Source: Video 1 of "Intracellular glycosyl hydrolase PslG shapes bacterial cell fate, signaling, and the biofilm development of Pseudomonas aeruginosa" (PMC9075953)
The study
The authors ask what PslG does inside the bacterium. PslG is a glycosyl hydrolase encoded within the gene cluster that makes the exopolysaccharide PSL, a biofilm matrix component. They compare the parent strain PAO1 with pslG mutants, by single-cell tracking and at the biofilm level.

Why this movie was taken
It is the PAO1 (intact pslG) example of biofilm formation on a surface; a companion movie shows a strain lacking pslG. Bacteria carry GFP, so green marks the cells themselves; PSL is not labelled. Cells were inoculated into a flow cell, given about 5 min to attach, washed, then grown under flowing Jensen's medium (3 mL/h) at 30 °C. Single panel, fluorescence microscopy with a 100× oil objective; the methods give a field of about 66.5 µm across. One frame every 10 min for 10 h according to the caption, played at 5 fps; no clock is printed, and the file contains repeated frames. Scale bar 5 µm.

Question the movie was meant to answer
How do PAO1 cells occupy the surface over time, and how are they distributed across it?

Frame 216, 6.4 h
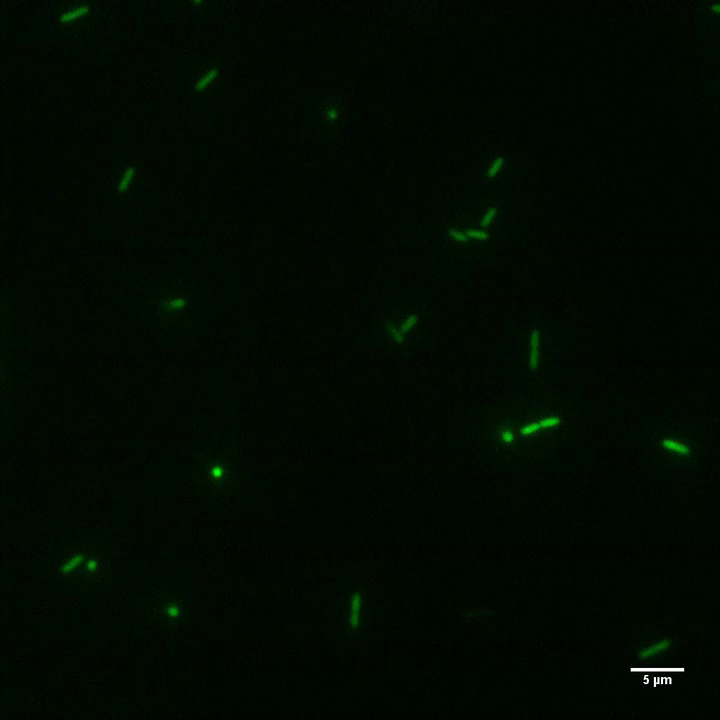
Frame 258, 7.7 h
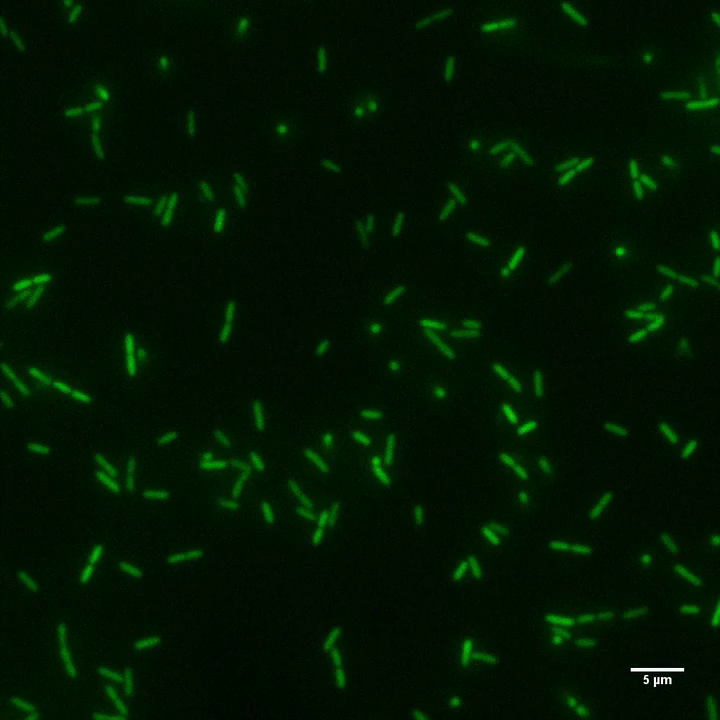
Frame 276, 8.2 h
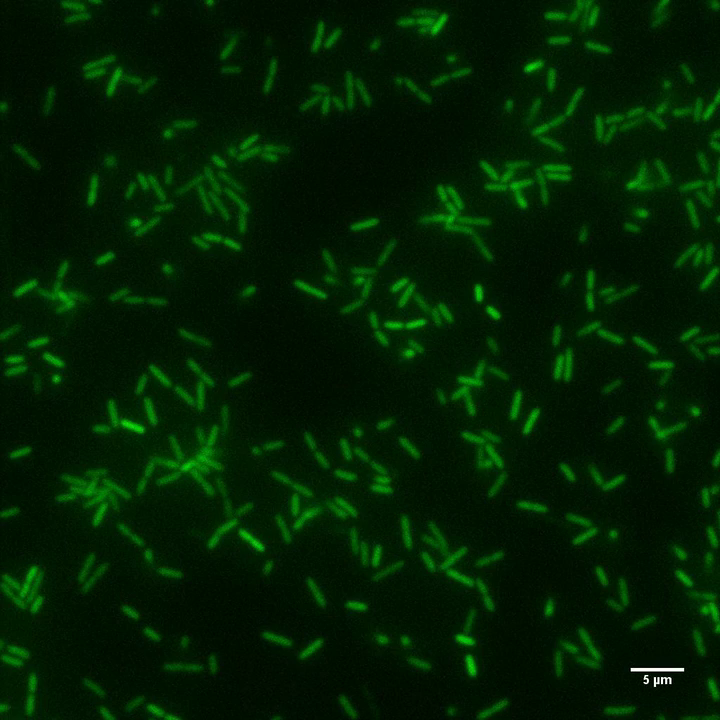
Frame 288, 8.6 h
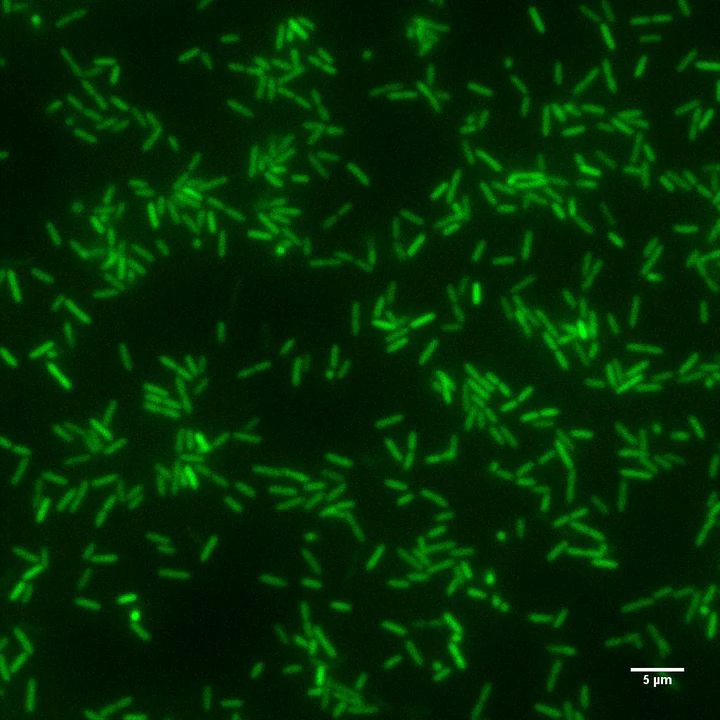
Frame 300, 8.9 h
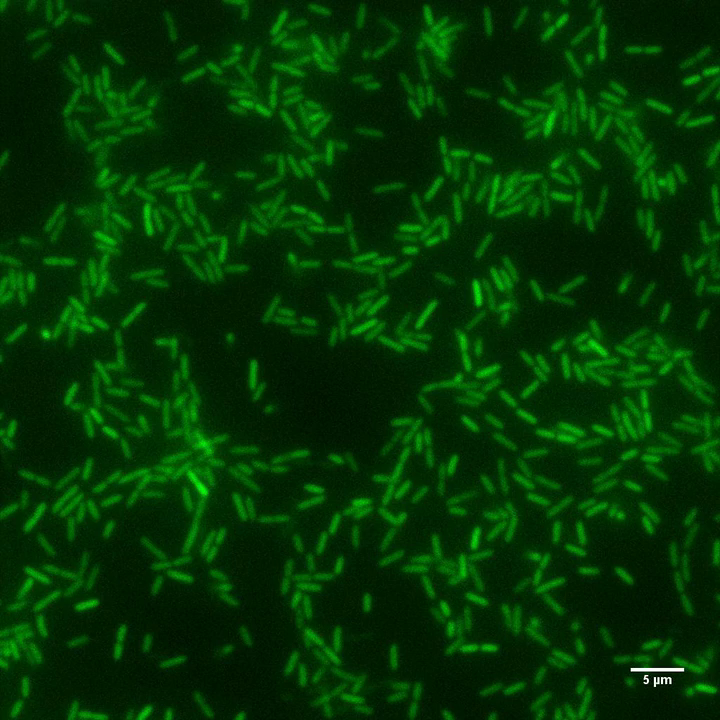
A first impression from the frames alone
Surface population grows faster than tracked cells divide. Estimated counts rise from about two dozen at 6.4 h to about 170 at 7.7 h and 350-400 at 8.2 h, a doubling about every half hour, while a tracked bright cell takes about 1.1 h between divisions. Better retention of daughters alone can at most reach the division rate. Net entry is therefore needed unless most untracked cells divide twice as fast. Inference: progeny released upstream land here, or cells crawl in from denser surface nearby. The background does not mention recolonization from the flow after the initial wash. This affects how a one-field comparison with the pslG mutant should be read, because a strain that releases fewer daughters would also supply fewer immigrants.

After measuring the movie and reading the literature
Surface bacteria accumulate twice as fast as dividing
In one field of this movie, bacteria on the glass double about every 26 minutes for 100 minutes although the cells that could be measured need about 52-60 minutes to divide, so much of the increase is probably cells arriving from outside the field, by a route the movie does not settle.

What cannot be settled comes first: the route by which cells entered was not imaged. No neighbouring field, flow direction or fast sampling is available, and only one PAO1 field exists.

The first reader noticed that PAO1 seemed to fill the glass faster than its cells divide. That holds. The file has 57 distinct images; working per image removes any dependence on playback. Between frames 216 and 276 counts rise from 26 to 362, and count and area both grow at 0.27 per image, a doubling in about 26 min. Over the same images 56 paired cells lengthen by 0.13 per image, a doubling in about 52 min (61 pairs by a second rule). Those pairs are only 5% of cell-steps, so I also counted constricted rods: 17 of 507 during the burst, 11 of 236 before. Nothing suggests that division doubled in speed, though that detector is coarse. One lineage inside the burst took six images. Cell length is stable.

If every daughter stayed, 26 cells would become about 99. The remainder implies that 61-77% of the final cells descend from arrivals. Net entry is inferred from this balance, not watched. Directly, 19 of 229 interior objects appear far from any earlier cell. Before the burst the figure is 40 of 246, a higher fraction; only per area of empty glass is the burst higher, by about eightfold. A clump of about eight cells also appears within one interval.

I favour landing from the liquid, because the interior fills nearly as fast as the border. The paper's own measurement weakens this: PAO1 twitches at about 1.9 µm/min, far enough in ten minutes to defeat my distance test. Crawling in from denser glass remains a serious rival. An upstream source is a guess supported only by the filtered medium and rapid flushing.

Earlier, net growth was 0.04-0.05 although cells elongated at 0.11-0.12, so losses dominated. In the ΔpslG movie, elongation is similar (0.094-0.130) and the region away from colonies grows more slowly than that; the region was chosen after the fact and the colonies are uncountable, so no strain comparison follows.

The source paper plots no counts over time and does not mention recolonisation. A flat then steep PAO1 rise is known (PMC7042694), as are early release and re-attachment (PMC3856045). What remains is one numerical balance, useful as a caution. Labelling residents at 6 h and counting unlabelled newcomers would decide it.

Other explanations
1. Better retention of daughters only: can lift growth from 0.04-0.05 to at most about 0.13, not 0.27. Probably contributes; as sole cause 3%.

2. Unmeasured cells divide twice as fast. Against: 17/507 vs 11/236 constricted, about 16% of pairs elongating by >0.22, the one lineage at 6 images. For: only about 5% of cell-steps were measured and those are quiet, isolated cells. 5%.

3. Crawling in from denser glass. For: 1.9 µm/min twitching, trails in Fig 3A, border slightly faster (0.291 vs 0.252), lower-right block fastest (0.43). Against: inner coverage at fr 276 is higher than border (0.120 vs 0.102), and displacement of nearest pairs is about 1 µm per image, but nearest pairing misses fast movers. A net gain needs denser glass outside, unseen. Main route 30-35%.

4. Reductive division or segmentation splitting: area and count agree, length constant. <1%.

5. Display gain, focus, threshold: three thresholds rise in parallel and the rise is plain by eye. 1%.

6. Missing or uneven images: elongation is 0.11-0.18 at every step fr 216-276, with only 2-16 pairs per step. 1%.

7. Stage shift: bright lineage stays in place fr 216-258; not checked after that. 1%.

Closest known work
Nearest opened: PMC7042694 (Lee et al. 2020; passages). Same: PAO1 counts per field stay flat through a variable lag 'despite both division and additional attachment', then rise steeply. Differs: division and detachment fitted within lineages, increase ascribed to families that keep progeny; I found no comparison of the field's rise with the division limit in the passages read, and did not see Fig S1.

PMC10564899 (2023; passages). Same: lag from replication balanced by detachment, then exponential rise. Differs: that rise is treated as reproduction on the surface once planktonic cells are removed; this one field does not fit that assumption.

PMC3856045 (2013; passages). Same: released cells in the effluent from about 6 h, and re-attachment in uncolonised areas. Differs: mostly daily effluent counts, no single-field balance.

PMC6420035: search summary only. Caldwell's growth-plus-attachment equation: from memory, unchecked.

Left as new: the numerical gap between growth (0.27) and division (0.13) in one PAO1 field.

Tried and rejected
Orphan test: the raw fraction went against a burst of landing (19/229 during vs 40/246 before); only normalised to empty glass does it rise, and it loses power as the field fills (empty area 9% by fr 252, 1% by fr 258). With twitching at 1.9 µm/min it cannot separate landing from crawling. Edge-led filling: border slightly faster, not decisive. Uneven timing: no sign, few pairs per step. Septum count: no rise, few septa detected. Video 2 whole-field growth abandoned for saturation. Literature searches found no such balance, but cover only openly licensed titles and abstracts.

